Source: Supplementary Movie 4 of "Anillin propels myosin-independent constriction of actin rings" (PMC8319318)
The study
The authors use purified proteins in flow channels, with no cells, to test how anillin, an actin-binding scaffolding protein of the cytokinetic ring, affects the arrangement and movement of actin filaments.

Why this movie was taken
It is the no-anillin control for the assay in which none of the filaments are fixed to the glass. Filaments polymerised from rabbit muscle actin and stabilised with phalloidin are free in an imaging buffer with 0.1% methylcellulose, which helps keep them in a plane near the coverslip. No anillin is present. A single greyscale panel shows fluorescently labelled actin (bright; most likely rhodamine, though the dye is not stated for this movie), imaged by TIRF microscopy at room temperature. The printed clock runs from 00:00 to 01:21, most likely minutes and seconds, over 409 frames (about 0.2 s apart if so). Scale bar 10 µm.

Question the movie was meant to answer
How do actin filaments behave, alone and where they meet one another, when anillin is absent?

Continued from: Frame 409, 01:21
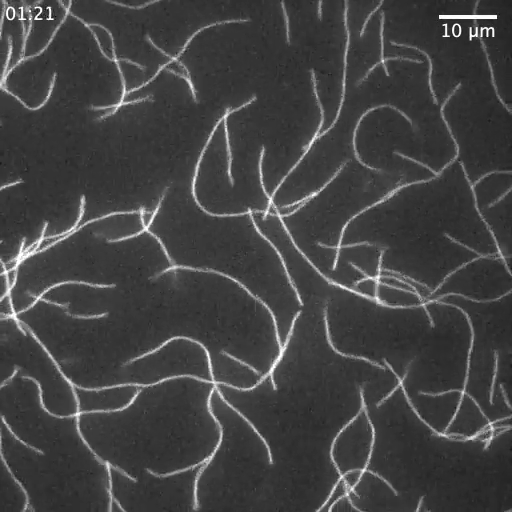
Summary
Phalloidin-stabilised actin filaments, held near the coverslip by methylcellulose, move like thermally driven semiflexible polymers. Water buffeting bends them, rotates short rods and probably lets some filaments snake lengthwise, while drag slows the long ones. From 00:00 they form a sparse, disordered layer, and by 00:04 their meeting points are already coming apart. The hook and its partner meet and part repeatedly, separate near 00:30, touch again from about 00:40, and stay in contact from about 01:05 to the end. The rod on the arched filament stays over 20 seconds, then leaves near 00:52. Contacts often end as they slip to a tip. Tips that meet briefly pass for growth, kinks, branches or a ring, as in the loop of three filaments at upper right (00:38), which later opens. Loose star-like clusters form and reshape, right of centre on and off from about 00:18, at lower right by 00:46, and at the left edge, where filaments gather most densely around 01:03. At 01:21 the layer is still disordered, with loose clusters but no lasting bundle or directed sliding.

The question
The movie answers this partly. It clearly shows that, without anillin, single filaments bend and diffuse, while most contacts I could follow came apart at least once. Crossings, overlaps and tip contacts form, slide and separate: the triangle at 00:38 is gone by 00:54, and the tight overlap at left closes near 01:03 but splays open before 01:21. The share of filament length bright enough to be overlapping stays near 6–7% from the first third of the movie to the last, and no shared drift or contraction appears. It does not show whether contacts are purely chance or weakly favoured by crowding, because some crossings and clusters outlast the observation. In denser actin solutions, methylcellulose bundles filaments only from about 0.2%, above the 0.1% used here (PMC2443286), so the lack of bundles fits. Nor can this control alone show what anillin does; that needs the matching anillin movie.

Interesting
1. Filaments share crowded meeting regions for long periods: at lower right at 00:38, 00:54 and 01:21, and at the left edge, where the labelled actin rises by roughly a third or more. Weak depletion attraction from methylcellulose, slow escape from a tangle, or filaments drifting in from outside the view could explain this. My confidence in any of these is low. Contact lifetimes could be compared across methylcellulose concentrations and with simulations of non-attracting filaments.

2. Contacts often seem to end by slipping off a tip rather than peeling apart. If so, a contact's lifetime should depend on its distance from the nearest tip, which matters when judging crosslinkers. I am only moderately confident, since some overlaps peel, and contacts near tips, such as the arch's left foot and the hook with its partner late on, can also last. Tracking filaments of known length would test it.

3. Tip contacts mimic annealing and growth, and their separation mimics severing. I am fairly confident that most are chance contacts, because many come apart and change partners, but rare annealing or light-induced breakage remains possible. Mixing two differently labelled filament populations would reveal joins, and varying the light dose would test breakage.

